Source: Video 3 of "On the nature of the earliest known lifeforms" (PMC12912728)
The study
The authors turned a Gram-positive bacterium, Exiguobacterium strain-Molly, into wall-less protoplasts (called EM-P). They grew them in half-strength tryptic soy broth with 7% Dead Sea Salt at 30 °C, followed their life cycle, and compared their shapes with published images of Archaean microfossils.

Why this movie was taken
It belongs to a set of movies (Videos 2 to 4) of live EM-P cells that carry intracellular vesicles, meaning membrane-bound compartments inside the cell, surrounded by the cell's cytoplasm. Single panel, greyscale; the view looks like phase contrast, which the paper uses for similar images, and no stain is mentioned. Bright halos around cells are an optical effect of phase contrast. The age of the culture, frame interval and total duration are not given, and no clock is printed. The caption gives the scale bar as "5mm", apparently a misprint for 5 µm, the value given for Video 2; this is not certain.

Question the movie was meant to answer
What do the vesicles and the cytoplasm of these cells look like, and does either change or move during the recording?

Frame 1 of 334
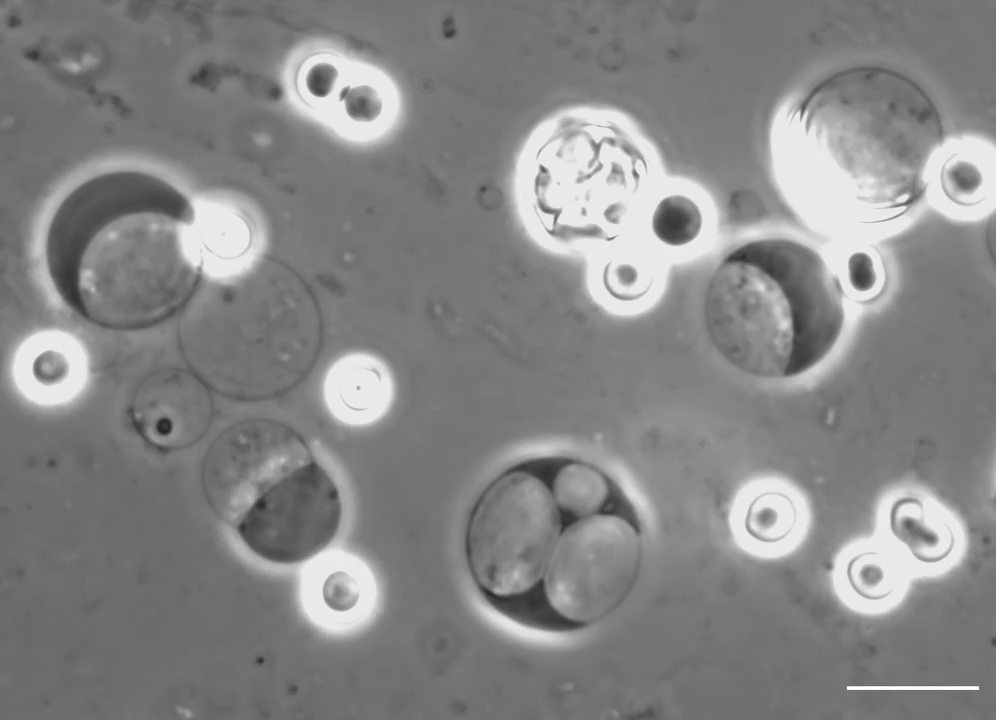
These are bacterial protoplasts: Exiguobacterium cells that have lost the peptidoglycan wall, leaving a membrane around cytoplasm. Without a wall to set shape or bear turgor, membrane area, membrane tension and osmotic balance with the salty medium govern their form. Earlier work on protoplasts of this kind found that the cell membrane folds inward and pinches off as hollow vesicles in late growth, and that small daughter cells then bud into them (PMC10963365); these vesicles probably arose the same way, but the frame shows only the result.

Several large cells are already strongly vesiculated. Phase contrast reports density here: the dark cytoplasm is probably rich in protein and ribosomes, while the vesicle interiors are much closer to the medium, so their contents are probably dilute. In two cells one large vesicle has pushed the cytoplasm into a crescent; in another it occupies about half the cell. A fourth holds three vesicles, the two larger ones oval, with cytoplasm confined to the gaps, suggesting that deformable membranes are packed together. Granules inside many vesicles could be small daughter cells, membrane fragments or trapped cytoplasm.

Pale, thin-rimmed spheres nearby are probably emptied cells or released vesicles, whereas the compact, haloed cells remain dense. The recording can now test whether granules move, vesicles shift or fuse, or cytoplasm redistributes.

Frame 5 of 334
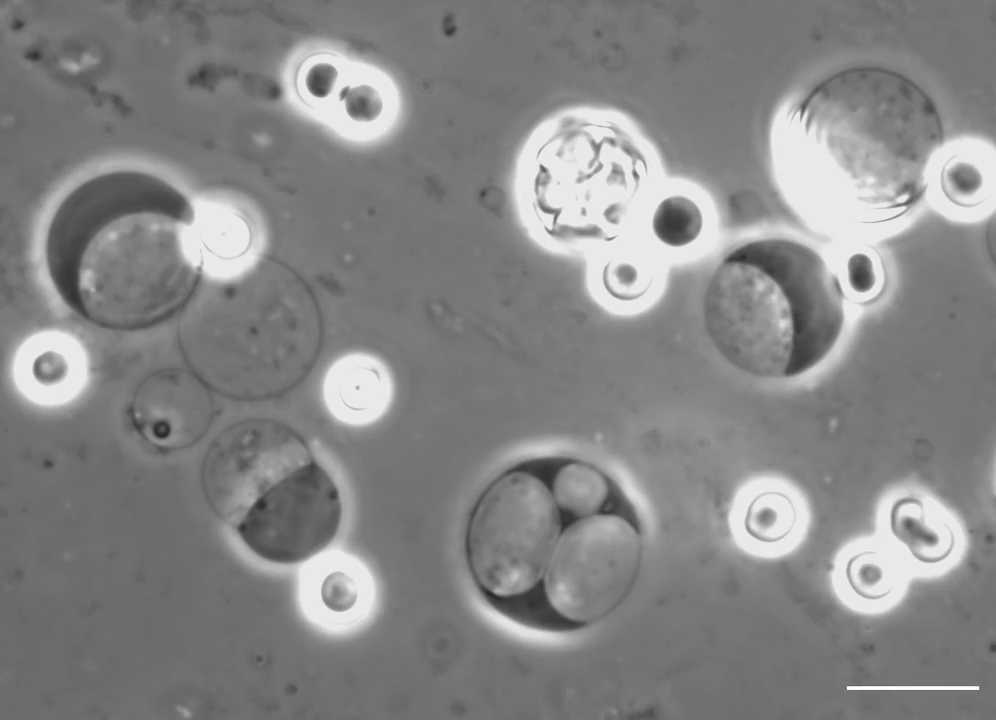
The vesicle contents are moving while the membranes around them hold still. In the crescent-shaped cell beside the small dense rod, the granules inside the vesicle have rearranged between the two frames, but the vesicle's edge and the cytoplasmic crescent have kept their outlines. Granules are also reshuffled in the half-filled cell and in the large pale sphere, and the single dark granule in the smaller pale sphere has shifted slightly and changed focus, so it has probably moved in depth too.

Small, uncoordinated shifts like these fit Brownian motion in a thin, watery fluid, supporting the idea that the vesicle interiors are dilute. Without a frame interval, the fluid's viscosity cannot be estimated, and self-propelled daughter cells are not excluded. The few dark spots in the dense cytoplasm stay nearly in place, as expected if it is crowded and more viscous. No vesicle has fused, split or visibly changed size.

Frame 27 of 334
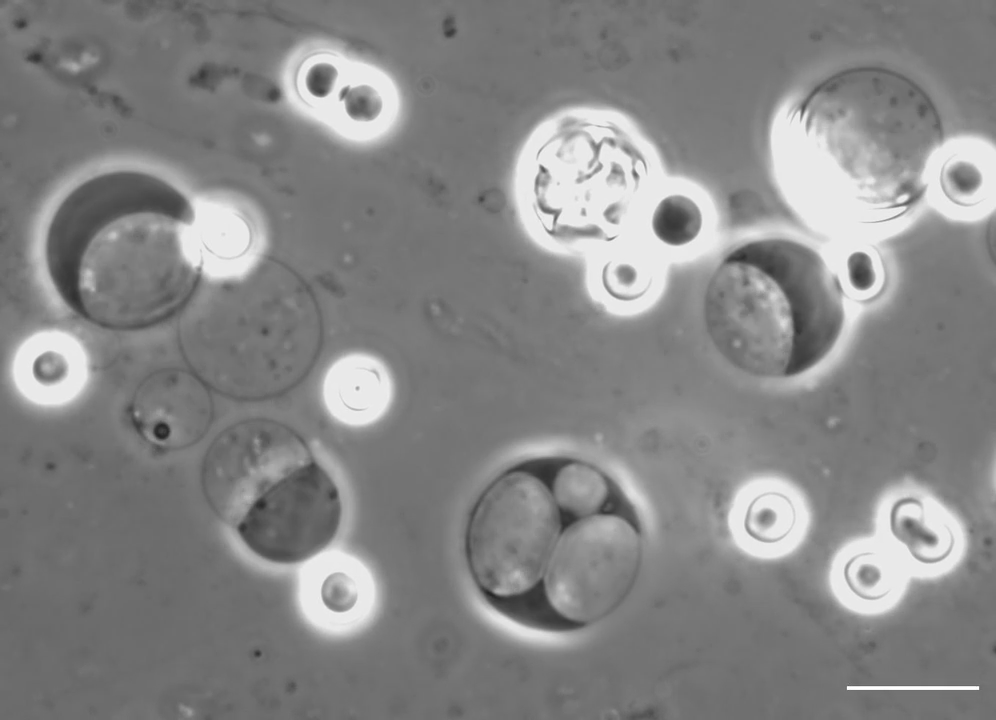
The vesicle membranes are acting as stable, closed barriers around fluid in which particles keep wandering. In the crescent-shaped cell beside the dense rod, granules repeatedly change position and focus with no shared direction, while the boundary with the cytoplasm stays put. The granules in the large pale sphere also reshuffle, and none visibly crosses its membrane. Loose specks in the medium shift too, so no cellular motor is needed: thermal motion probably suffices, although active movement by some granules is still possible.

The bright band along the cytoplasmic boundary is at least partly phase halo, so it does not show that granules collect there.

In the three-vesicle cell, granules move inside both oval vesicles, yet the ovals neither round up nor merge, and the cytoplasm keeps filling the gaps between them. This suggests that packing forces and membrane tension are close to balanced over this interval. The dense cytoplasm shows no visible streaming.

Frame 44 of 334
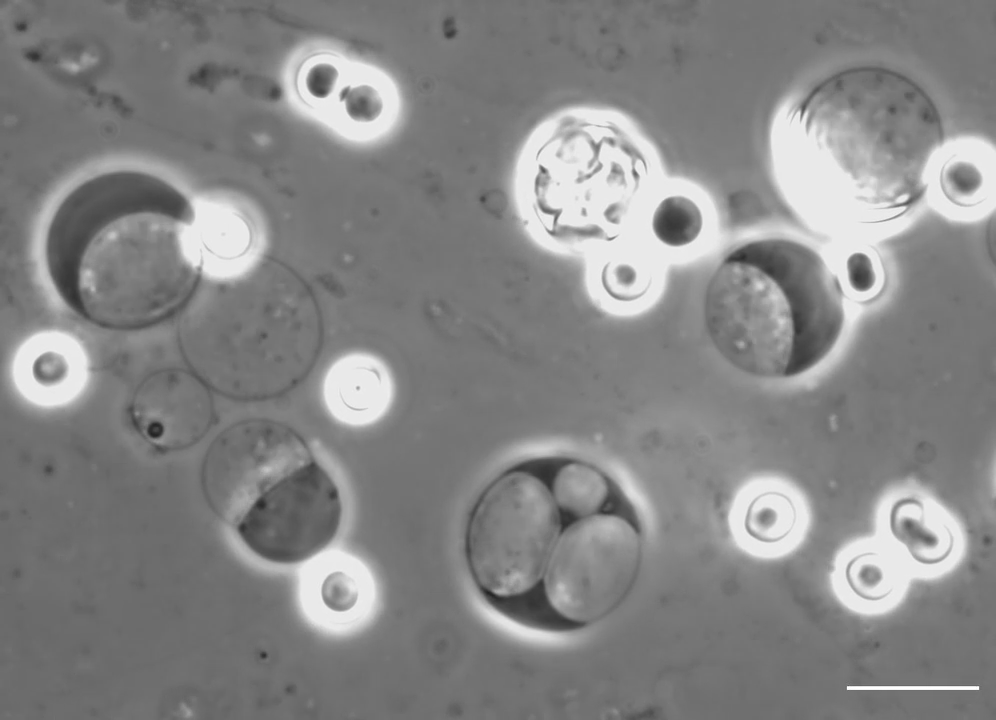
Individual granules inside the vesicles differ in how freely they move, while the membranes that confine them still do not yield. In the crescent-shaped cell beside the dense rod, most granules rearrange, but one bright granule on the side away from the cytoplasm wanders only slightly, repeatedly changing contrast as if it bobs in depth. It may be larger, slowed by a nearby membrane or loosely tethered to it; the frames cannot separate these.

In the smaller pale sphere, the single dark granule creeps sideways in small steps, staying near the same edge. Diffusion hindered close to the membrane could explain this, and so short a run in one direction is not evidence of propulsion.

The cytoplasmic crescents, the half-filled cell's boundary and the three packed vesicles keep their shapes. A tiny body in the cytoplasm between those vesicles stays in place, supporting the view that cytoplasm holds particles more firmly than vesicle fluid does.

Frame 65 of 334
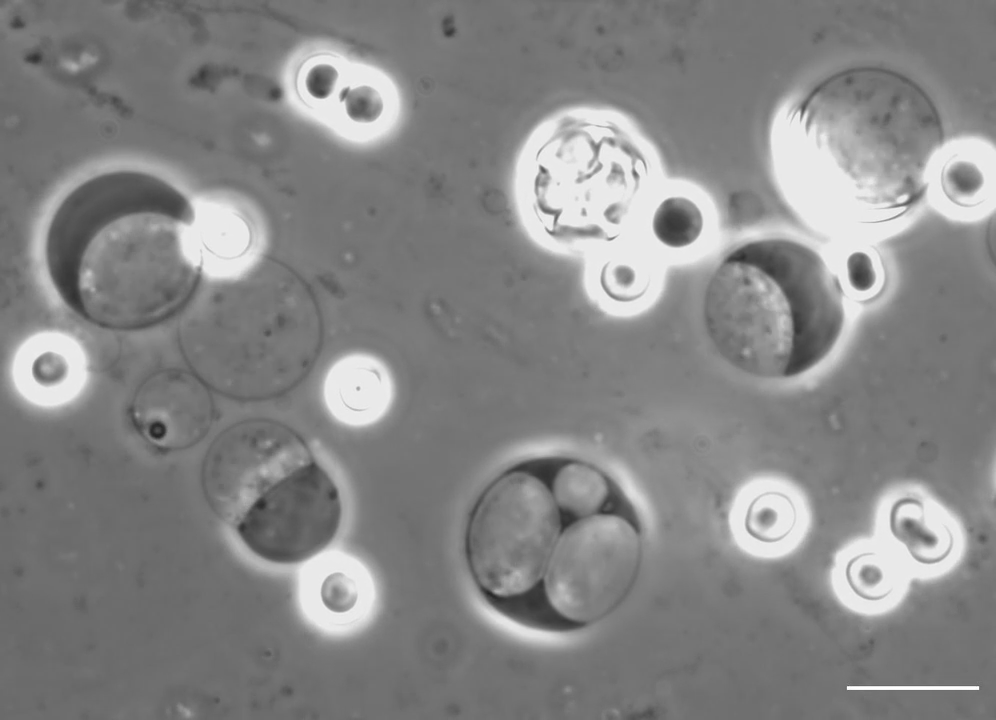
The granules keep diffusing inside intact vesicles, and the cells themselves have not visibly changed. In the crescent-shaped cell beside the dense rod, the vesicle's granules form a new arrangement at each moment. The bright one noted earlier stays in the same neighbourhood while fading in and out, which still fits hindered motion near a membrane or a loose tether. In the large cell just beyond it, dark granules also reshuffle beneath a steady outer membrane.

The single granule in the smaller pale sphere has barely advanced and mainly changes focus, which weakens the case for steady propulsion. A loose speck in the medium below the half-filled cell has likewise drifted and blurred, so passive motion in depth is enough to explain such changes.

In the three-vesicle cell, the more granular oval keeps a bright zone at one end, but the dark and bright grains within that zone rearrange from moment to moment. Granules are therefore moving there rather than being held, and the lasting brightness is probably in part phase halo from the adjoining cytoplasm. The small round vesicle in the same cell shows no moving granules, so the load of particles differs between vesicles of one cell. The cytoplasm keeps its boundaries, and no vesicle visibly grows, fuses or releases its contents.

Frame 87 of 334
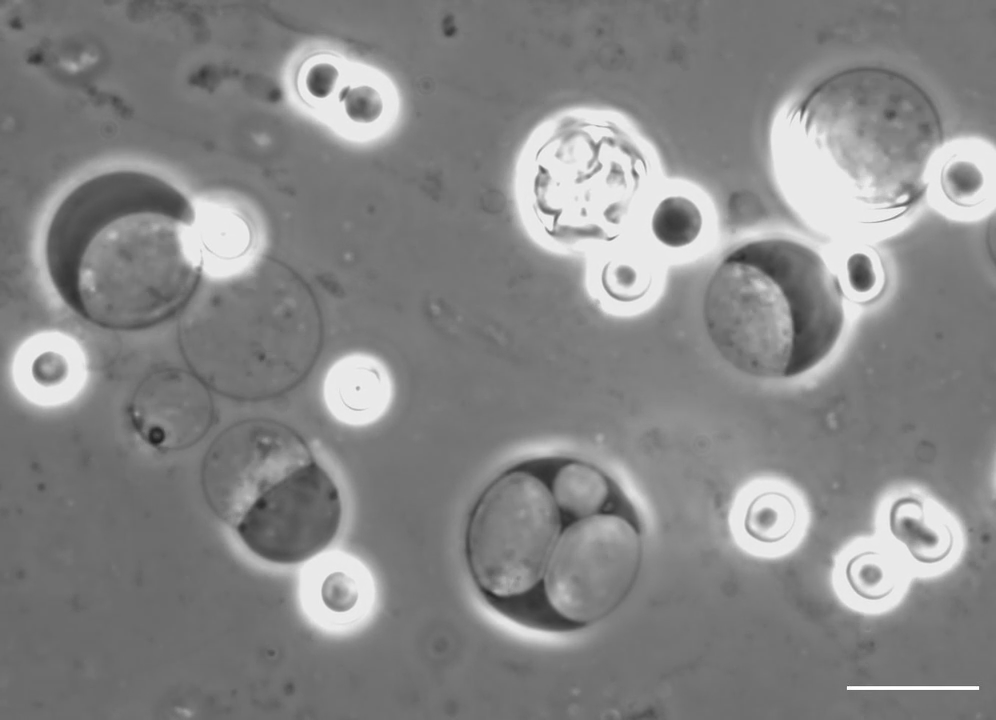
The vesicles continue to hold freely moving granules without any visible change in the cells' architecture. In the crescent-shaped cell beside the dense rod, the bright granule that had lingered on the side away from the cytoplasm is no longer distinct. There and in the large cell beyond, the dark granules take up a new arrangement each time with no common drift or circulation, which still favours thermal motion over streaming.

The large pale sphere shows about as many distinct granules as before. One sharp dark granule fades and returns near its middle, while a bright pair near the rim on the side away from the crescent-shaped cell keeps its place as smaller grains pass by. That pair is probably attached to the membrane, although material resting against the outside of the sphere cannot be excluded.

The single granule in the smaller pale sphere has moved about 0.3 µm toward the rim, roughly its own radius if the scale bar is 5 µm, and still lies beside the membrane, consistent with hindered diffusion or a loose attachment. In the three-vesicle cell, grains keep rearranging in the bright end of the more granular oval, whereas the small body in the cytoplasm keeps its place between the vesicles, so cytoplasm holds particles far more firmly than vesicle fluid does.

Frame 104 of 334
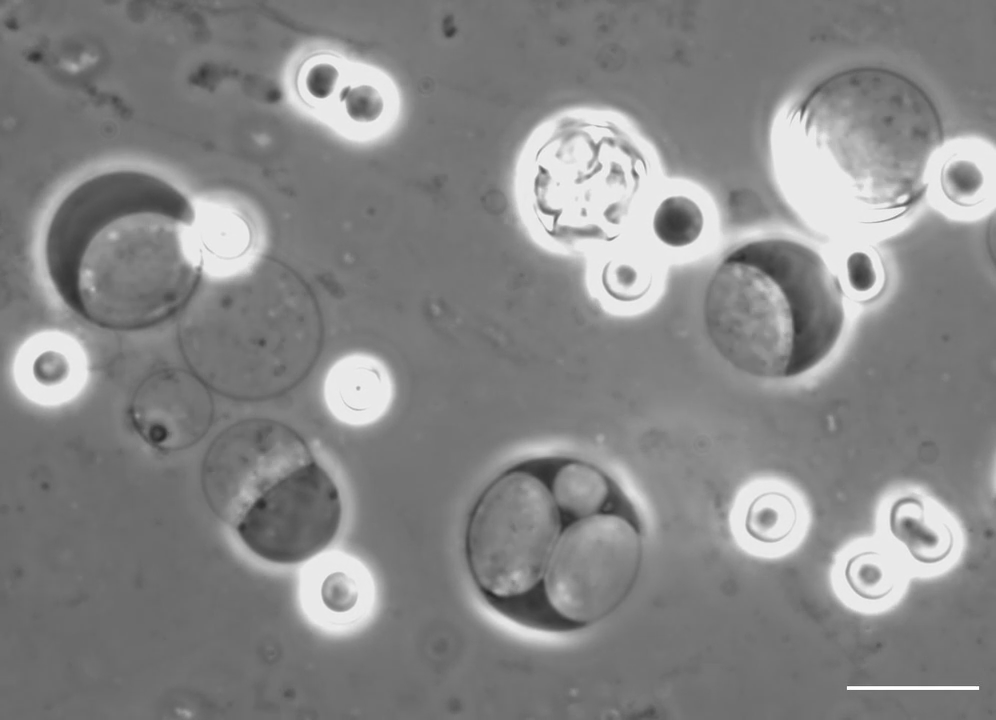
The granules keep diffusing within closed vesicles, and the cells' architecture is again unchanged. In the large pale sphere a sharp dark granule wanders near the middle and small grains around it come and go, but the number of distinct granules fluctuates without an obvious loss, as expected when a fixed population moves through the focal plane. The bright pair near the far rim stays in place among them, so some material there is restrained while its neighbours are free.

In the large cell beyond the crescent-shaped one, dark granules that lay mostly toward one side now appear nearer the far membrane as well, but they got there by irregular rearrangement, not as a moving group. A temporary uneven distribution is expected when few particles diffuse at random.

The single granule in the smaller pale sphere alternates between a sharp ring and a blurred dark spot while hardly moving sideways. It is probably bobbing in depth beside the membrane. In the half-filled cell, the bright texture next to the cytoplasm is redistributed, yet the boundary itself holds, so granule motion there is not visibly deforming it.

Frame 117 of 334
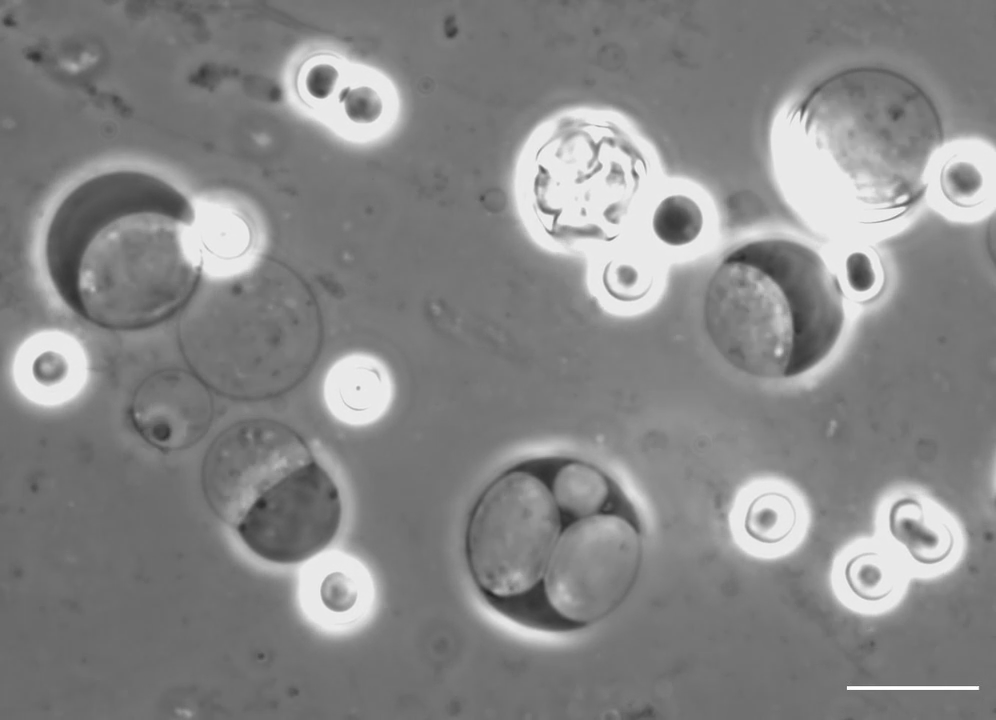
The vesicle fluid keeps its granules mobile, and some now come close together without visibly affecting the membranes. In the large cell beyond the crescent-shaped one, several dark granules that were scattered at the start end up as a small cluster. This could be a chance encounter, overlap at different depths or true adhesion; only granules that then move as a unit would support adhesion.

In the crescent-shaped cell, a dark granule appears near the lower end of the cytoplasmic boundary, and a bright one later occupies nearly the same place. It may be one granule moving through focus, which reverses its contrast, so dark and bright granules need not be different kinds of particle.

Dark granules also become distinct in the half-filled cell's vesicle, away from the cytoplasm, showing that its contents are not confined to the bright boundary zone. The crescents and packed ovals hold their shapes, and no vesicle fuses or opens.

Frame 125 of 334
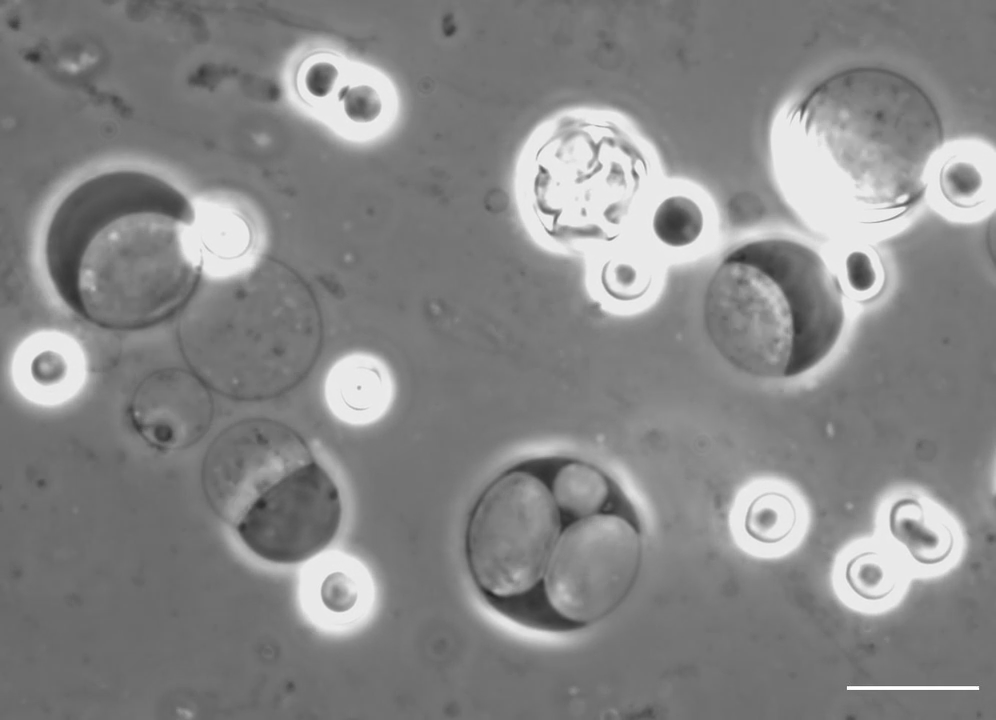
The granule in the smaller pale sphere makes a large excursion in depth: its sharp ring gives way to a faint, enlarged blur and then begins to firm up again, while the sphere's rim, the cytoplasmic spots of the half-filled cell and the other membranes stay sharp. The granule itself has therefore moved out of the focal plane, and so is not pinned at one height.

In the large pale sphere, the dark granule near the bright dense cell also wanders, by about 0.3 µm if the scale bar is 5 µm, so it is mobile, though larger and perhaps slower than the small grains that take up a new pattern each time. The bright pair near the opposite rim does stay put, which viscosity alone cannot explain; attachment to the membrane is likely.

The other crescent-shaped cell shows similar restraint: a bright clump and a separate bright spot keep their places along the cytoplasmic boundary while fainter texture inside the vesicle shifts. Membrane fragments or buds attached to that boundary are possible, but no connection is resolved.

Beside the dense rod, the bright granule near the crescent's lower end has disappeared from that spot, consistent with movement through focus. In the large cell beyond, the cluster separates into two dark bodies and then leaves one compact body in clear view, so whether grains adhered remains open. The vesicle boundaries remain unchanged.

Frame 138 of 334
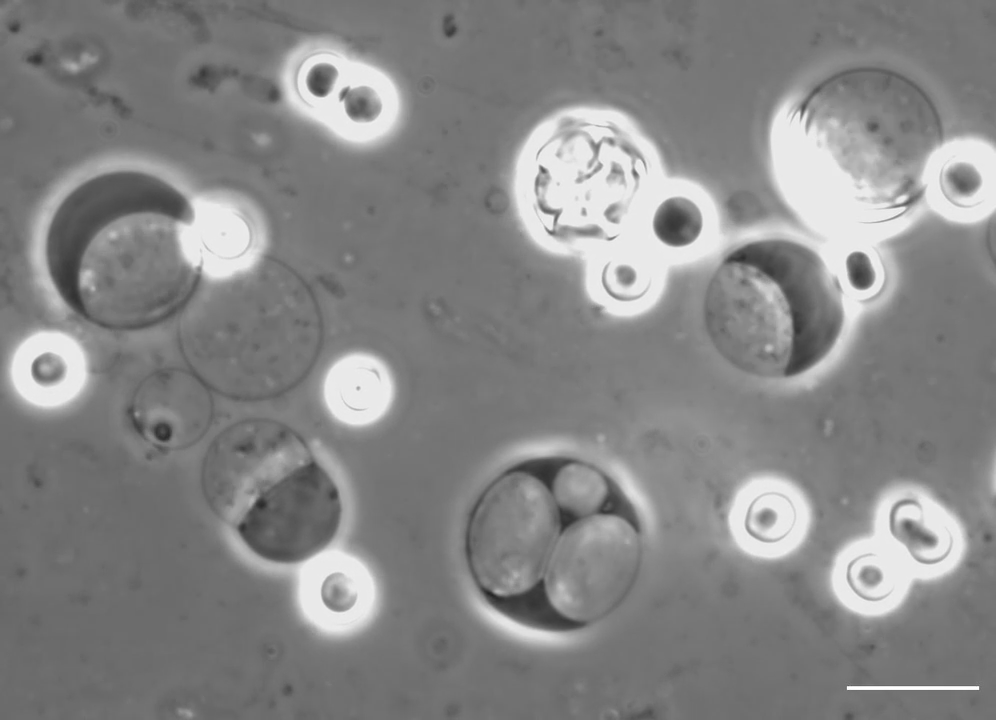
The vesicle fluid keeps its granules diffusing, and the membranes around it still hold their shape. In the crescent-shaped cell beside the dense rod, a bright granule is again visible near the crescent's lower end, where one had vanished earlier. This fits a granule bobbing through focus near the membrane, although a different granule arriving at the same place cannot be excluded.

In the half-filled cell, dark granules gather into patches away from the cytoplasm, and these patches change form from moment to moment. They behave more like separate particles meeting by chance than one rigid aggregate.

The other crescent-shaped cell offers a useful contrast: its bright clump stays at the cytoplasmic boundary while darker texture in the same vesicle rearranges. That strengthens the case for local attachment to, or slowing by, the membrane, but a tether remains unresolved. No cytoplasm visibly flows, and no vesicle fuses or changes size.

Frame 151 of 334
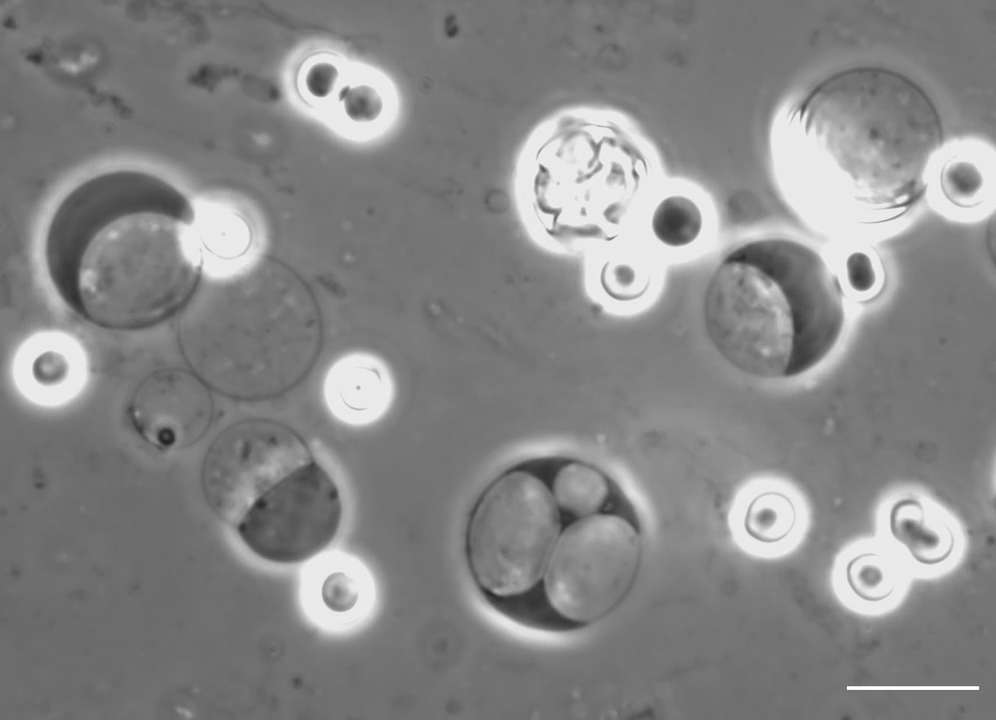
The granules in the half-filled cell's vesicle keep regrouping, while the dark spots in its cytoplasm hardly move, so one cell shows both a mobile and a restrained compartment. In the vesicle, the dark patch on the side away from the cytoplasm persists and changes outline and tilt, ending as an elongated body. It could be a small cluster, grains overlapping in depth or a single elongated particle tumbling; lasting shape would be needed to choose. The cytoplasmic spots, two at the vesicle boundary and one near the outer edge, hold their places, probably through crowding or membrane attachment.

In the smaller pale sphere, the dark granule moves slightly closer to the rim and appears as a sharp ring, without pushing the membrane outward. That small step still fits hindered diffusion, and argues against completely rigid anchoring.

The bright granule near the lower end of the crescent beside the dense rod stays close to that spot and ends dimmer, as expected from motion through focus. The vesicles remain closed and unchanged in size.

